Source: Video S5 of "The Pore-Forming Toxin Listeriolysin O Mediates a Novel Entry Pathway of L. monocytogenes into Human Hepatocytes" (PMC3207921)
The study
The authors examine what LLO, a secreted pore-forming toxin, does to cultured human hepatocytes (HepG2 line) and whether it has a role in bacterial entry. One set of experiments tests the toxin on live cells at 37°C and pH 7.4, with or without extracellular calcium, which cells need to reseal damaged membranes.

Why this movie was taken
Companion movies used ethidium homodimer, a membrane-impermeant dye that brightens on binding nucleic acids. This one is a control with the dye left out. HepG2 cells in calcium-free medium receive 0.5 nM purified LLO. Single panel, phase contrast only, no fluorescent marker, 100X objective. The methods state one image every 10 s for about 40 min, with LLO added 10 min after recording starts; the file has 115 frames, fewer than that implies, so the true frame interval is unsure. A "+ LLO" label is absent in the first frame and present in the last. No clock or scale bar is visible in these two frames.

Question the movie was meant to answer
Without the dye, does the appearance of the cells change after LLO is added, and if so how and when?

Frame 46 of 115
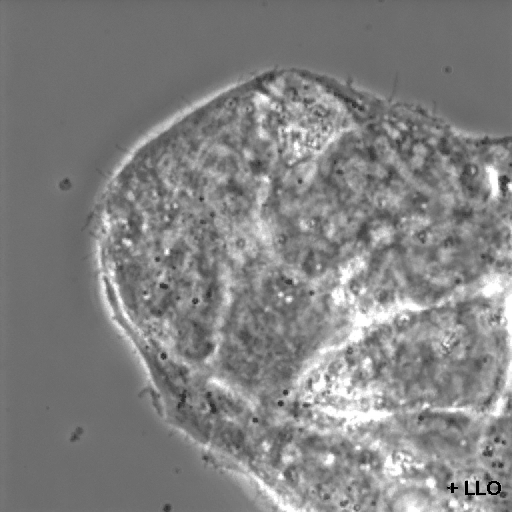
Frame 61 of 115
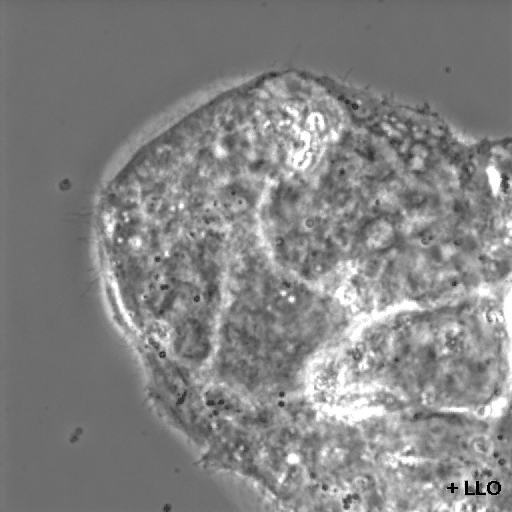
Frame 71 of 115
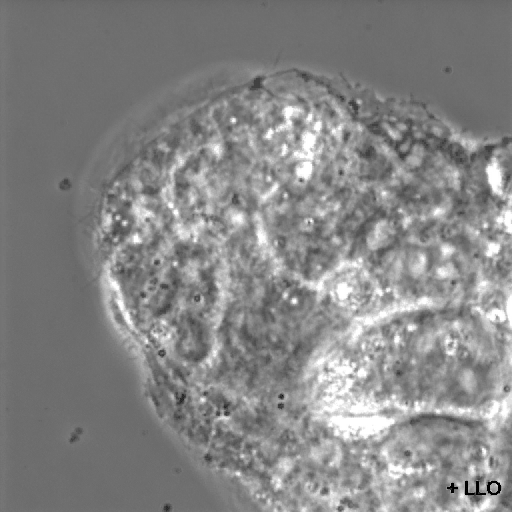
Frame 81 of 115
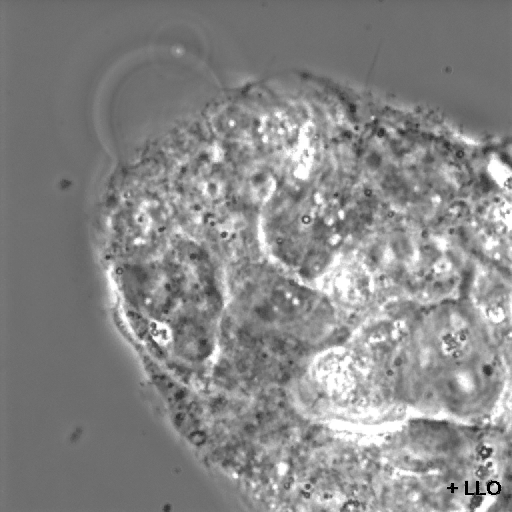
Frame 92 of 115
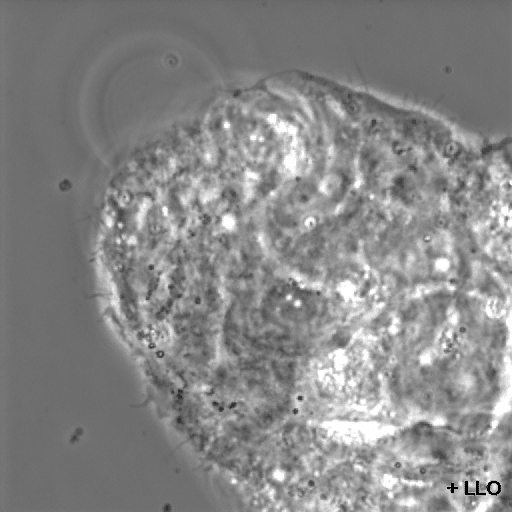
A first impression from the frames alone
A broad, low membrane lift converts abruptly into one narrow-based, near-spherical bleb. Seen: a pale band spans most of this edge through frame 72. By frame 75 a taller dome with a narrower base stands there, and the adjoining edge looks flat again. Earlier and later growth is slow. Inference: this looks less like steady inflation than a mechanical instability. The detached sheet may have peeled suddenly at one spot and drained fluid from the rest of the band, or the shallow pocket may have snapped to a lower-energy spherical cap once its area allowed. Flattening of the neighbouring edge would mean membrane re-settled on the cortex without calcium, which simple swelling does not predict. A faint outer arc remains beside the new dome, so two overlapping blebs at different heights, or a phase halo, are alternatives.

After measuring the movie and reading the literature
Poisoned cell's low swelling breaks into one bubble
In one toxin-treated liver-cell cluster, a broad, slowly advancing swollen rim suddenly gave way at one place, and while a large round bubble grew there the swollen rim on either side slowly shrank back; whether the bubble caused the shrinking was not tested.

The tests that would establish a cause come first: actin and membrane labels, z-stacks, pressure and replicates are all absent, and the one timing test did not favour the dome coming first.

What is seen, in one event in one movie, is clear. From about frame 60 to 72 a pale, textured rim advanced along the free edge of S5, its projected area rising from about 2300 to 5500 px². At frame 72 dark patches appeared at its base. One frame later, about 20 s, a smooth dome stood there, its arc starting at the rim's old outer line. It grew, slowing, from a radius of 51 to about 73 px. Exposure, drift, frame order and glass debris do not explain it, and the outer arc is its halo.

The first reader was right that the change is abrupt and that the adjoining edge goes down. The retreat is slow, however: 8 of 9 flank positions reversed (the ninth failed to track), and the left flank lost 46% of its area by frame 84, about 4 min. The dome ended at more than twice the rim's whole area. Snap-through at constant volume is therefore not a sufficient account, though real volumes are unknown.

The likeliest account is ordinary bleb mechanics in a swollen cell: the margin's support fails at one place, bare membrane balloons, and relieved pressure lets the rim sag. I put this at about 55%. Four measurements weigh against it. Fitted flank turning points fall at frames 69.5-72, before the dome is visible, although slowing growth biases that fit early. An edge line outside the rim was already drifting inward from about frame 60. Cell texture sharpened across the event, so cell height or focus may have changed. And of four bleb or bulge events examined in S5 and S3, one shows clear neighbour retreat, one partly and two do not.

Of five other movies opened, none shows the full sequence. S3, with the same toxin and no calcium, shows a faint bleb at frames 72-75 while the adjacent band stops advancing; its other bands keep growing. Sampled frames of S1, S6, S7 and S8 show none.

The paper reports only swelling and lysis for S5; Figures 5 and S6 do not show this event. The nearest paper opened, PMC5709380, already gives threshold bleb onset and pressure relief. What is left is a single example of neighbours receding around one bleb's onset in a perforated cell: a new case of a known kind, worth repeating with labels and depth.

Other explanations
(a) First reader's snap-through of a detached pocket at conserved volume with membrane re-settling on cortex, about 14%. For: abrupt dome, flank retreat. Against: flanks take about 4 min, dome grows for about 25 frames to twice the band area, re-attachment not visible.
(b) Unrelated bleb at another height with the band fading or going out of focus, about 13%. For: one focal plane, halo overlap, cell sharpness changes across the event. Against: arc starts at the old band edge, band texture vanishes under it, glass debris steady.
(c) Wider rounding or loss of swelling independent of the dome, about 16%. For: growth already slowing, fitted flank turns before frame 73, left-edge line outside the band moving inward from about frame 60. Against: the dome keeps inflating; the lower-left line is unchanged.
(d) Halo, splice or refocus artefact, about 2%. Against: checks.

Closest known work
Nearest opened: PMC5709380 (passages), bleb model and experiment: a weakened patch above a critical size or pressure blebs, growth slows, cell pressure drops. Same: threshold onset, decelerating growth, pressure relief. Differs: no toxin, no broad swelling beforehand, no receding neighbour in the passages read.
PMC3989058 (opened, passages): review; detachment or cortex rupture starts blebs, pressure gradients can persist locally. Differs: migration.
PMC4395349 (opened, passages): osmotic stress breaks cortex, blebs lower pressure. Differs: cryoprotectants.
PMC8037347, PMC9938277 (not opened; abstract openings): toxin effects on cells, the latter including blebbing.
PMC1564437 (not available): non-equilibration of pressure in blebbing cells; likely relevant, unread.
Left as new: one example of a broad rim reversing on both sides around the onset of one large bleb in an LLO-treated, calcium-free cell.

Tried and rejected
Flank tracking crashed in a check and lacked its file; redone in a check. Failed interior tracks not used for timing. Volume balance abandoned: no z data. S3 sphere (107-108) and S5 left bulge (95-102) examined as repeats and not counted, as no clear neighbour retreat was seen. Neighbour flat by frame 75: rejected. Seven literature searches, titles and abstracts only, returned no blister-to-bleb switch with LLO. The call budget was used up, so no further test could be run at revision.

